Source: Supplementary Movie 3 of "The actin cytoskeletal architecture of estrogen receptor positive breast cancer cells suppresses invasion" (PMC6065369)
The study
The authors stimulate or inhibit the estrogen receptor (ER) in cultured human breast cancer cells and examine the actin cytoskeleton, movement of the cell edge and invasion.

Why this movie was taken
It follows actin in living MCF7 cells, an ER-positive human breast cancer line, under different ER activity. Cells express eGFP-Lifeact, a label for filamentous actin, shown in cyan. Three panels, left to right: Vehicle (control), Estrogen (stimulates ER) and Tamoxifen (the ER inhibitor). Doses for this movie are not stated. Widefield fluorescence, described as one frame every 5 min; the printed clock runs from 0.0 h to 40.1 h in the last usable frame. Each panel has a bar labelled 20 µm; the movie description says 10 µm, so the scale is uncertain, as is the unlabelled bar at lower right.

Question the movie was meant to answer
Does stimulating or inhibiting ER change how actin is arranged in these cells and how the cells and their groups behave over time, and if so how?

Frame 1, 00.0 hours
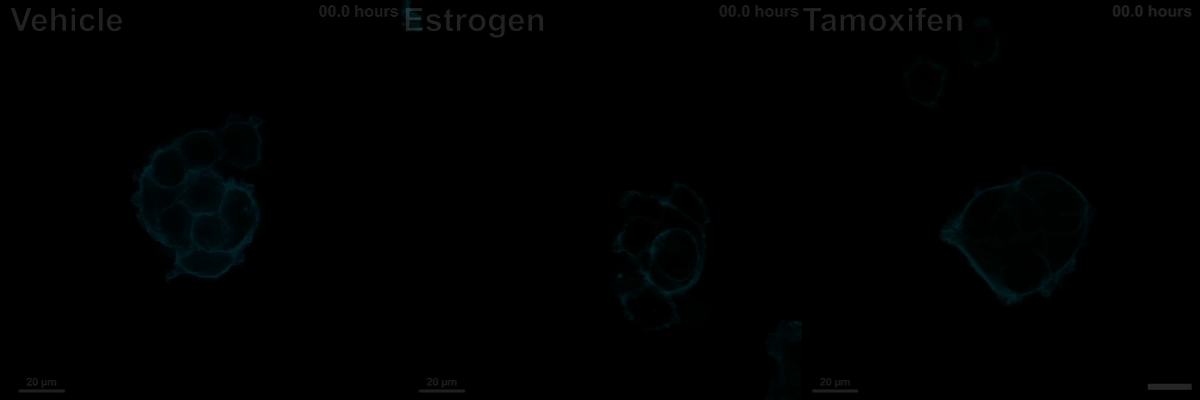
MCF7 cells are epithelial breast cancer cells that still hold together through E-cadherin junctions, each backed by a belt of cortical actin. Actin at the free edge does a different job: branched filaments push out lamellipodia and ruffles, while myosin-bearing bundles pull the edge in and keep a colony compact. ER acts mainly as a transcription factor, changing actin regulators over hours, though faster signalling from the membrane is also known from other work. The experiment asks whether pushing ER activity up or down shifts this balance between protrusion, contraction and adhesion.

At the start, all three groups are small islands with Lifeact concentrated at the cortex and little filamentous actin in the cell interiors. The vehicle island, about nine cells, has strong actin along contacts and a thicker outer rim bearing short, ruffle-like protrusions, so its edge is active but not spread. The estrogen group is smaller and looser, with rounded cells. The tamoxifen island already has a smooth, continuous peripheral actin band, thinner internal junctions and one tapered corner, suggesting shared tension around its edge; two single cells lie apart. Because time since treatment is not given, these differences may simply be where each island started, so each is best judged against its own later behaviour.

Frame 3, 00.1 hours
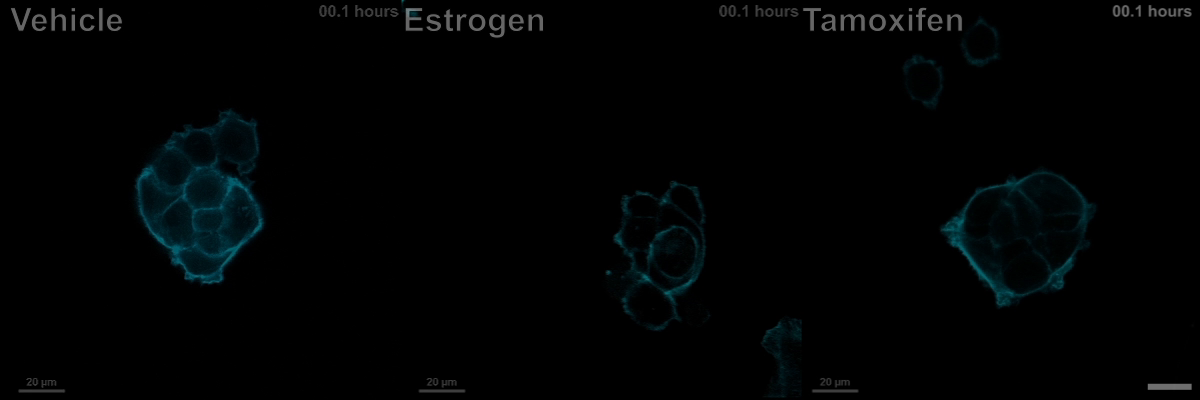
Over these roughly ten minutes, the islands rework their free edges while staying joined, at the pace expected of actin turnover at the membrane. In the vehicle island, the pointed protrusion on the lowest cell withdraws, then a broader ruffle forms along that cell's base. The cell at the opposite end reshapes its outer ruffle and puts a small protrusion into the gap beside it. The flank next to the lowest cell pulls from rounded to nearly straight, probably because actomyosin tension spans the neighbouring cells. Smooth, tensed edge is therefore not special to tamoxifen. A new actin line also crosses one interior cell: it could be a division furrow or a contact coming into focus.

The estrogen group barely changes, and the tamoxifen island keeps its band and tapered corner, with small ruffles at its corners. The overall Lifeact rise is a video fade-in, since the labels brighten too, so it says nothing about actin assembly. No drug-specific response is evident yet.

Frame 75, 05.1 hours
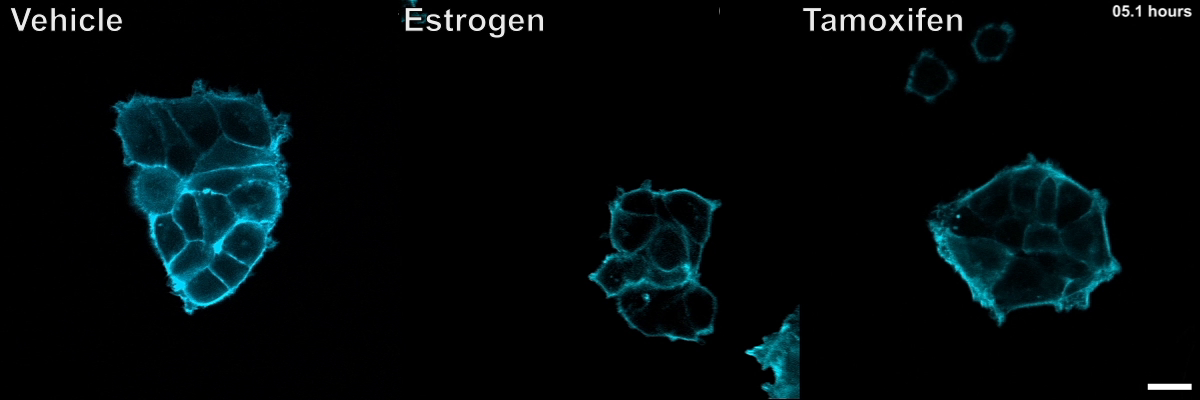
The vehicle island grows by dividing and spreading while its junctions hold, nearly doubling its area. The interior cell crossed by the new actin line stays split into two small cells, so that line was probably a furrow. A central cell and a neighbour beside it, both rounded at 1.0 h, are each replaced by two flatter cells by about 1.5 h; a flank cell then bulges from about 2 h and becomes two neighbours by 3.5 h. All fit mitotic rounding, though without a DNA label division is inferred. Another flank cell has rounded since 4.3 h. The outer gap closes, and the upper cells spread behind ruffles, turning the oval into a wedge of about 14 cells. Bright actin at multicellular junctions probably marks where tension converges.

The tamoxifen island gains about half its starting area, and a cell rounded at 2.6 h leaves two smaller cells by 3.5 h. Its smooth band becomes straighter segments between protrusive corners, so the earlier band was not a stable tamoxifen state. The estrogen group gains a third to a half, partly because a rounded cell, blurred at first, settles beside it and joins by about 2.5 h. Inside, one large round cell sits in a crescent-shaped neighbour. Growth is so far greatest in vehicle, but one island per condition cannot establish an ER effect.

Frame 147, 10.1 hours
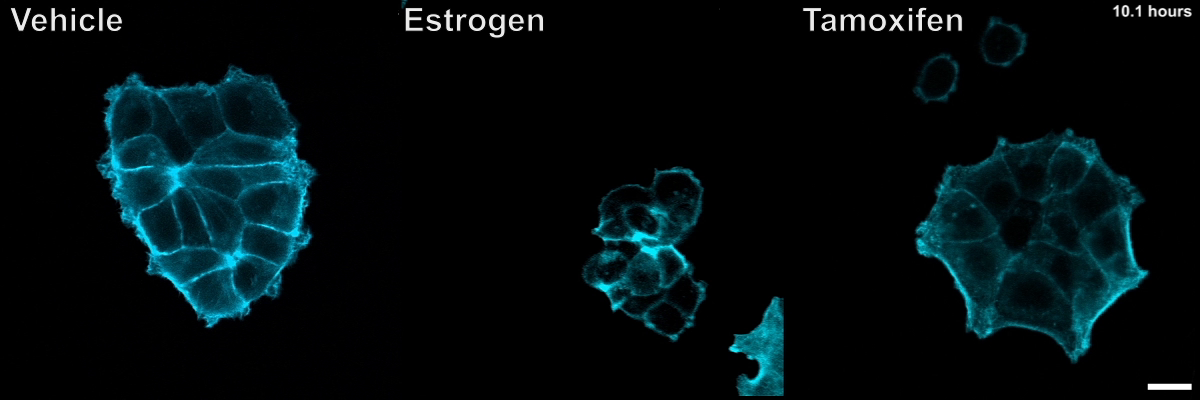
The islands now diverge in how they use their actin. The tamoxifen island spreads most, gaining roughly 60% in area against about 40% in vehicle. From about 8.5 h its rim becomes scalloped, with bright inward-curving actin arcs strung between pointed corners. This is the shape expected when contractile cables pull between anchored points, although neither adhesions nor myosin are labelled. Its two detached cells stay small, so the spreading is not shared by every cell in the panel.

In the vehicle island, the rounded flank cell flattens by 6.0 h. A partition appears in it at 6.8 h and is a straight, actin-rich contact by 7.6 h, so division is likely. Contacts converge on a bright rosette-like vertex, while the rim keeps ruffling and advancing.

The estrogen group gains almost no area but partly comes apart and re-forms. From about 5.7 h a cleft opens between its upper and lower cells, which round into lobes, while a rounded cell bridges them. By about 8 h the halves draw together and actin intensifies at the contacts between them. The bridging cell then shows a partition by 9.3 h, possibly a division. Contraction at the shared contacts could explain the reclosure, but so could cells piling up or poor attachment.

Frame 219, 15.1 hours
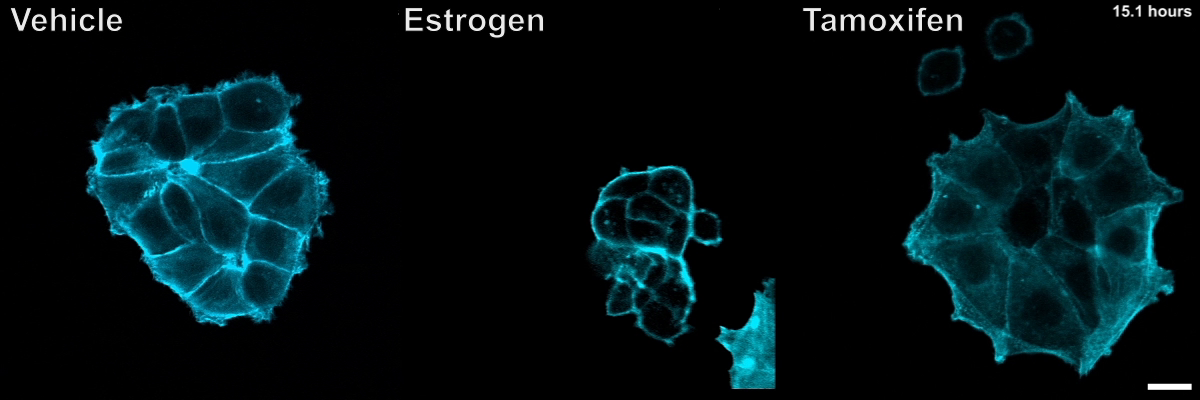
The tamoxifen island keeps spreading and is still the fastest to gain area, nearly half again, mostly after about 11.8 h. Its cells flatten into broad sheets with faint filamentous actin across their interiors. The rim gains pointed corners with shorter inward-curving arcs between them, so the scalloping now looks sustained. Probably new anchored protrusions subdivide the contractile edge as it advances.

The vehicle island gains little area and keeps a short, ruffling rim. Actin at its rosette-like vertex fluctuates, then surges by 14.3 h and condenses to a compact focus, while small actin-rich puncta appear beside it from 13.5 h. Converging contacts may be pulling there, or membrane may be folding or being internalised.

The estrogen group's cleft briefly reopens near 10.8 h, then its upper cells join into a smooth dome under a continuous actin rim, suggesting cortical tension that rounds them together. A rounded cell within the dome is split by a new curved contact between about 12.9 and 13.3 h, so division probably continues under estrogen. From about 12 h a small rounded cell comes into focus at the group's side and settles there. A blurred patch below the dome suggests that cells lie at different heights.

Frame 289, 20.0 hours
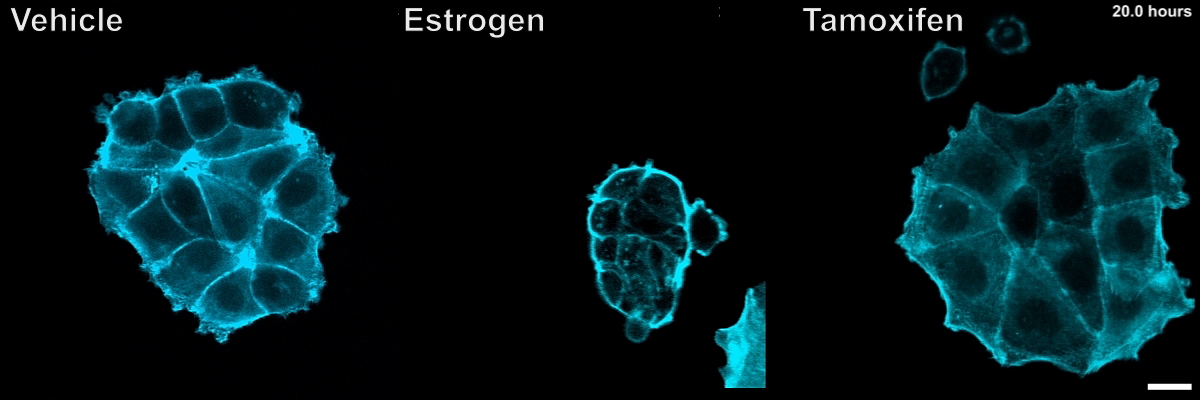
The estrogen group completes its rounding: its lower lobes draw up against the dome between about 16.7 and 18.4 h, leaving one smooth oval under a thick, continuous actin rim with thinner contacts inside. Cortical tension shared around the outside, together with cell–cell adhesion, would minimise free surface this way, although weak grip on the substrate could do the same. The small side cell enlarges and puts out short protrusions, so not every cell in that panel is compacting.

In the tamoxifen island spreading slows. The deep arcs become shallower, and by 18.4 h short protrusions break up the bright arc on one flank as actin strengthens along the contacts behind it. The scalloping I called sustained is therefore being remodelled.

The vehicle island advances slightly while its main vertex stays actin-rich. A second vertex briefly resolves into a small ring at 16.7 h, and another brightens by 20.0 h. Converging tension remains plausible, but the ring could also mark a tiny apical lumen; without polarity markers this is a guess.

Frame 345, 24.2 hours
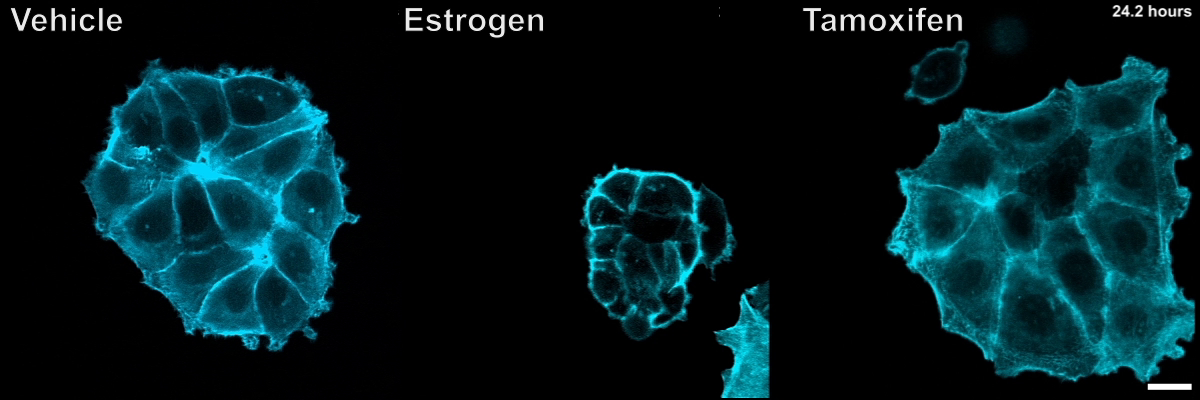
The vehicle island now works mainly by rearranging its contacts, while its area rises by about another seventh. Upper cells elongate toward the rosette-like vertex, whose actin focus opens into a gapped, ring-like patch at 22.9–23.5 h and closes again by 24.2 h. The second vertex loosens, then its actin extends along the adjoining contact at 22.9 h before refocusing. Pulses of contraction and relaxation would explain this, but so would a small lumen or membrane folds opening and closing.

In the tamoxifen island, a vertex near one flank gains actin from 22.9 h as contacts converge on it, so such foci are not unique to vehicle. The island gains at least an eighth in area; it has reached the edge of the field, so its spreading is now underestimated. One detached cell rounds into a blurred ball by 24.2 h while the other stays sharp, suggesting mitotic rounding or lift-off.

The estrogen group's smooth oval was not an endpoint: its lower cells become lobed again, probably as the shared cortex loosens, and its area grows by about a sixth. Its side cell flattens into a thin, ruffling sheet along the group's flank, so at least this cell can grip the substrate under estrogen.

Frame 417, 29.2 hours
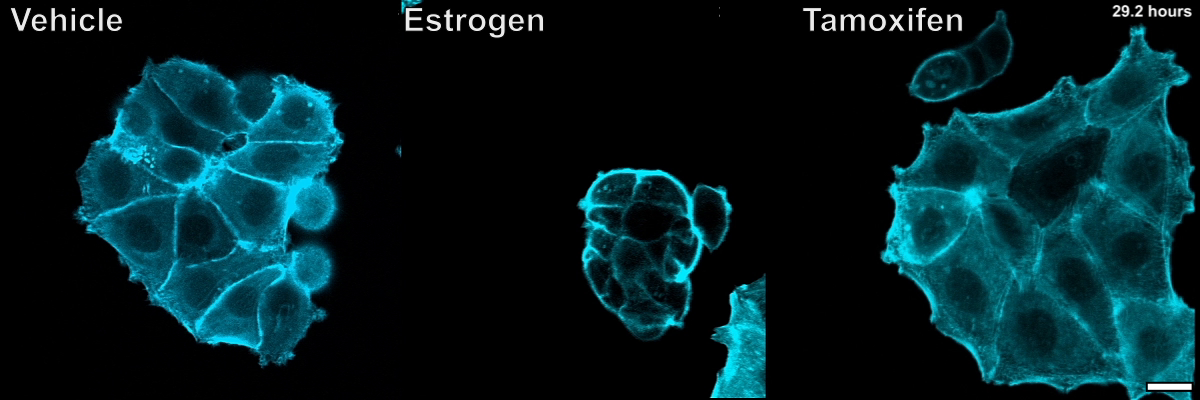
The vehicle island loses cells from its spread sheet as several round up in succession. One flank cell, flat at 25.8 h, is a ball by 26.7 h; its neighbour follows by 27.5 h, and upper cells also round. Mitotic entry is likely at first, but the first ball stays undivided for at least 2.5 h, longer than the earlier inferred divisions, so mitotic delay, stress or detachment are alternatives. The neighbours now form the edge, with thick actin where they contact the first ball. The second vertex loosens as its partners round, and a gap opens beside the main rosette from 28.3 h, either a small lumen or a contact torn by tension.

Under tamoxifen, the blurred detached cell probably divides. Its ball elongates at about 26.0 h, two small bodies appear from 26.2 h, and by 26.9 h two cells share a thin contact, one of them also pressed against the other detached cell. The blur was therefore probably about two hours of mitotic rounding, and both division and new junctions persist there. The main island still spreads, partly beyond the field.

The estrogen group smooths its lower lobes again, while its side cell pulls in its sheet and becomes compact, so that spreading was reversible.

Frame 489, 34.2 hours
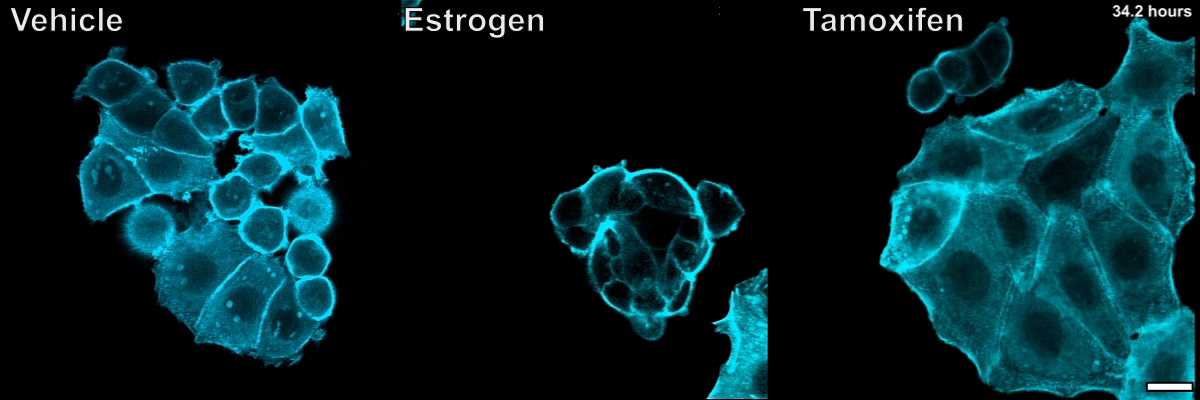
The vehicle island passes through a wave of probable mitotic divisions that breaks up its sheet. Between about 30 and 31.7 h many more flat cells round into balls, some with radial fibres like the retraction fibres that tether mitotic cells, and the remaining cells pull apart into separate pieces. The rosette is lost as its partners round. Pairs of smaller cells with thick cortical actin then appear, first in the upper group from 31.7 h and along the flank by about 33.8 h, and begin bridging the gaps. This favours division over detachment, but rounding lasts about five to six hours in two cells that do divide, and the first flank ball is still undivided after about 7.5 h, so mitotic delay, perhaps from imaging stress, is plausible.

Under tamoxifen, the other detached cell rounds for about two hours and leaves two small daughter-like cells by 32.7 h, so both of the original detached cells have now probably divided. The main island stays flat and joined; its scallops soften, and actin runs in parallel lines along several contacts.

The estrogen group loses its smooth outline. A cleft notches its upper flank at about 31.3 h, and from 32.7 h a cell emerges beside it with a pointed protrusion. By 33.8 h two small cells sit outside the thick rim, either a division or cells moving into the focal plane.

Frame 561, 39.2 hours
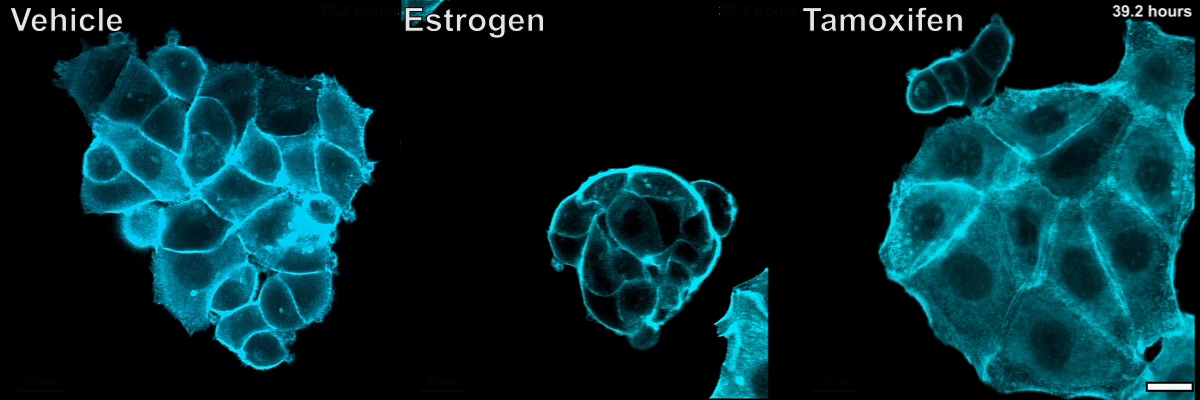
The vehicle island closes its mitotic wounds and becomes a cohesive, more cellular sheet. The small, probable daughter cells flatten and rebuild straight, actin-rich contacts, sealing most of the central gaps by 35.8 h, so the break-up was transient. More cells round up on one flank at 35.0 h and near the lower end at 35.0 and 36.7 h, where fibres span the gap as a cell retracts; smaller paired cells replace them by 38.3 h. Not every ball resolves: one has stayed round for about 8 h. The first flank ball turns intensely Lifeact-bright from about 35.5 h and collapses between its neighbours at about 38.0 h, after some 11 h of rounding. By 39.2 h a small round cell with its own rim sits beside a ragged bright patch, suggesting a late division or respreading, though extrusion or death is possible.

The estrogen group enlarges by about a tenth under a thick, continuous rim. The two small cells outside it flatten against the flank, and large rounded cells appear in the interior, so the group becomes a broad dome with lobes still attached.

The main tamoxifen island stays broad and flat, with no clear rounding, and actin stays strong along contacts converging near one flank. Its detached cells, now four, tighten into a joined chain, so junctions still form under tamoxifen.

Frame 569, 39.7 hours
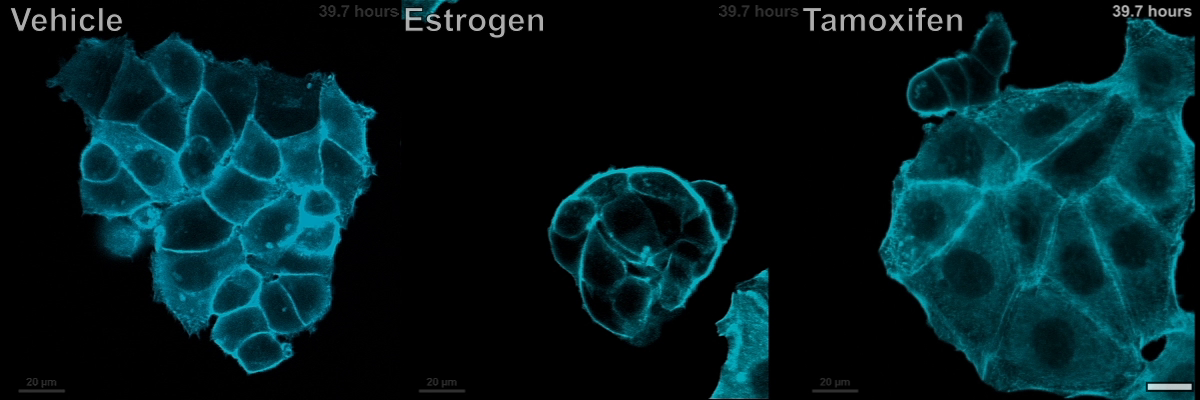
The vehicle island keeps sealing gaps left by its divisions, while tension pulls at other junctions. The slit between the small lower cells shrinks as their edges meet, but small gaps open at several actin-rich vertices higher up, so repair and loosening occur side by side. The Lifeact-bright patch resolves into a second rimmed cell beside the small round one. Two neighbouring cells where one ball collapsed favour a very delayed division over death. The blurred flank ball shifts outward by 39.7 h and a small actin-rimmed body appears between it and the sheet. This could be a bleb, a fragment or the start of an unequal division, so its fate remains open.

The estrogen group stays domed under its thick rim: a small flank bulge withdraws while a dark cleft opens between inner cells and actin gathers beside it, consistent with tension pulling on those contacts. The tamoxifen island remains broad, flat and joined, and the detached chain now meets its edge: thin protrusions bridge the narrow space and by about 39.6 h much of the chain's flank lies against the sheet.

The overall Lifeact drop is a video fade-out, as the labels dim too, so it does not show actin loss.

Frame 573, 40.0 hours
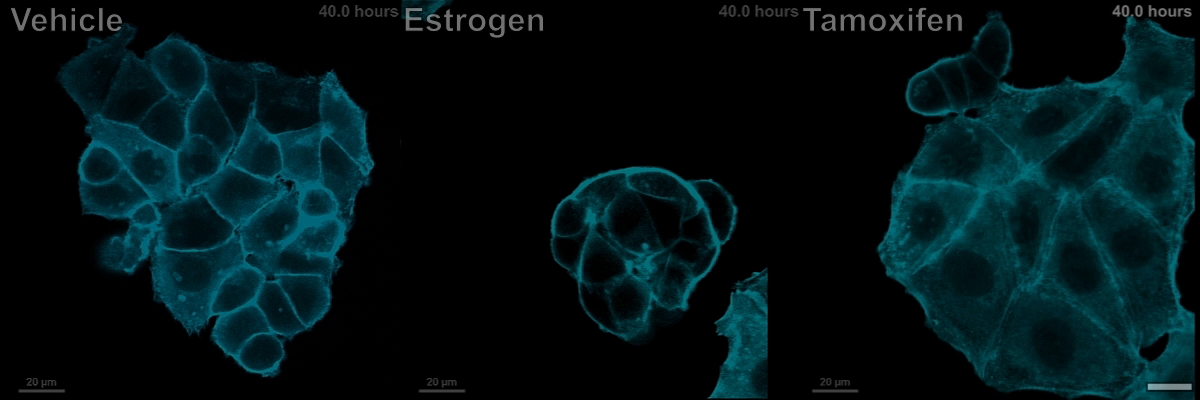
The vehicle island's junctions are still opening and re-closing rather than sealing steadily. Beside the two cells formed from the Lifeact-bright patch, small holes widen at one vertex among ragged actin strands. A slit between two upper cells opens, nearly closes at 39.9 h, then reopens longer. The slit among the small lower cells also narrows and widens again, so my earlier account of steady closure was too simple. Fluctuating actomyosin tension on immature contacts would explain this.

The blurred flank ball is alive enough to remodel its surface. By 39.9 h a finger-like process with a swollen tip extends beside it, and by 40.0 h this has become a broader, irregular, actin-rimmed lobe, while the small body nearer the sheet keeps its own rim. Such speed fits blebbing followed by cortical actin assembly. Cells also bleb as they leave mitosis, so an unequal or multipolar division after long arrest is as plausible as respreading or early death. The lowest cell is compact and round; it probably arose by division about three hours earlier, so incomplete spreading is likelier than a new mitosis.

The estrogen group's lower rim becomes slightly more lobed. The tamoxifen island stays flat, and small holes open along its new contact with the chain. The continuing dimming is the video fade-out.

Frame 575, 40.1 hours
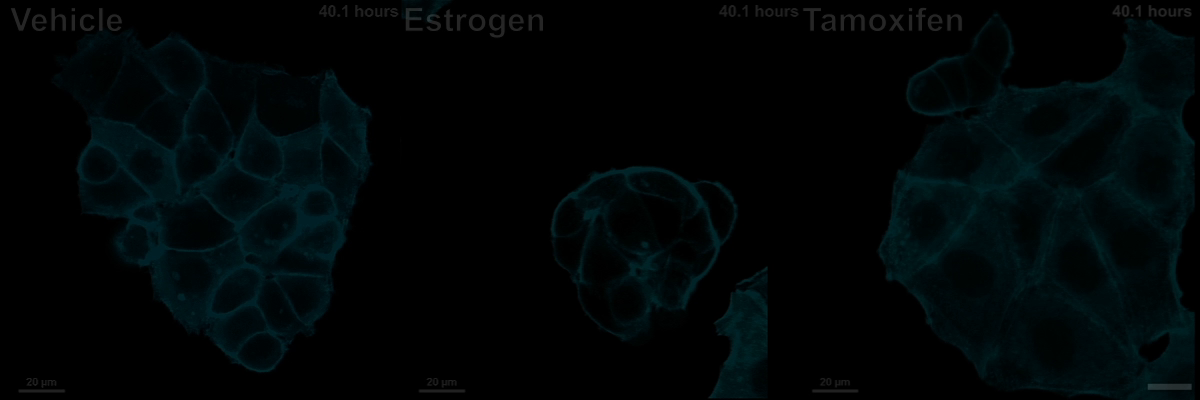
The vehicle island's junctions swing back toward closure within about ten minutes, which fits fluctuating tension on young contacts better than permanent tearing. Beside the two cells formed from the Lifeact-bright patch, the ragged holes collapse into a clump of actin, the small central vertex gap seals, and the slit between the upper cells shortens to a small hole. One actin-rimmed opening among the lower cells persists. On the flank, the irregular lobe rounds into a compact body with a continuous actin rim, beside the smaller rimmed body against the sheet. This suggests bleb retraction with cortical reassembly, though whether the two are daughters stays unresolved.

The estrogen group keeps its thick rim while its central actin shifts slightly, and the tamoxifen island is essentially unchanged.

Across 40 h, the vehicle island roughly quadruples its area through two bouts of probable division. The estrogen group only about doubles, cycling between lobed and domed with its rim about twice as bright as its interior at the start and end. The tamoxifen island expands about sixfold within the field, and its initially strong rim fades relative to its interior. That fits ER activity favouring cortical compaction and ER inhibition favouring spreading, but one island per condition, with differing starting states, cannot establish it.

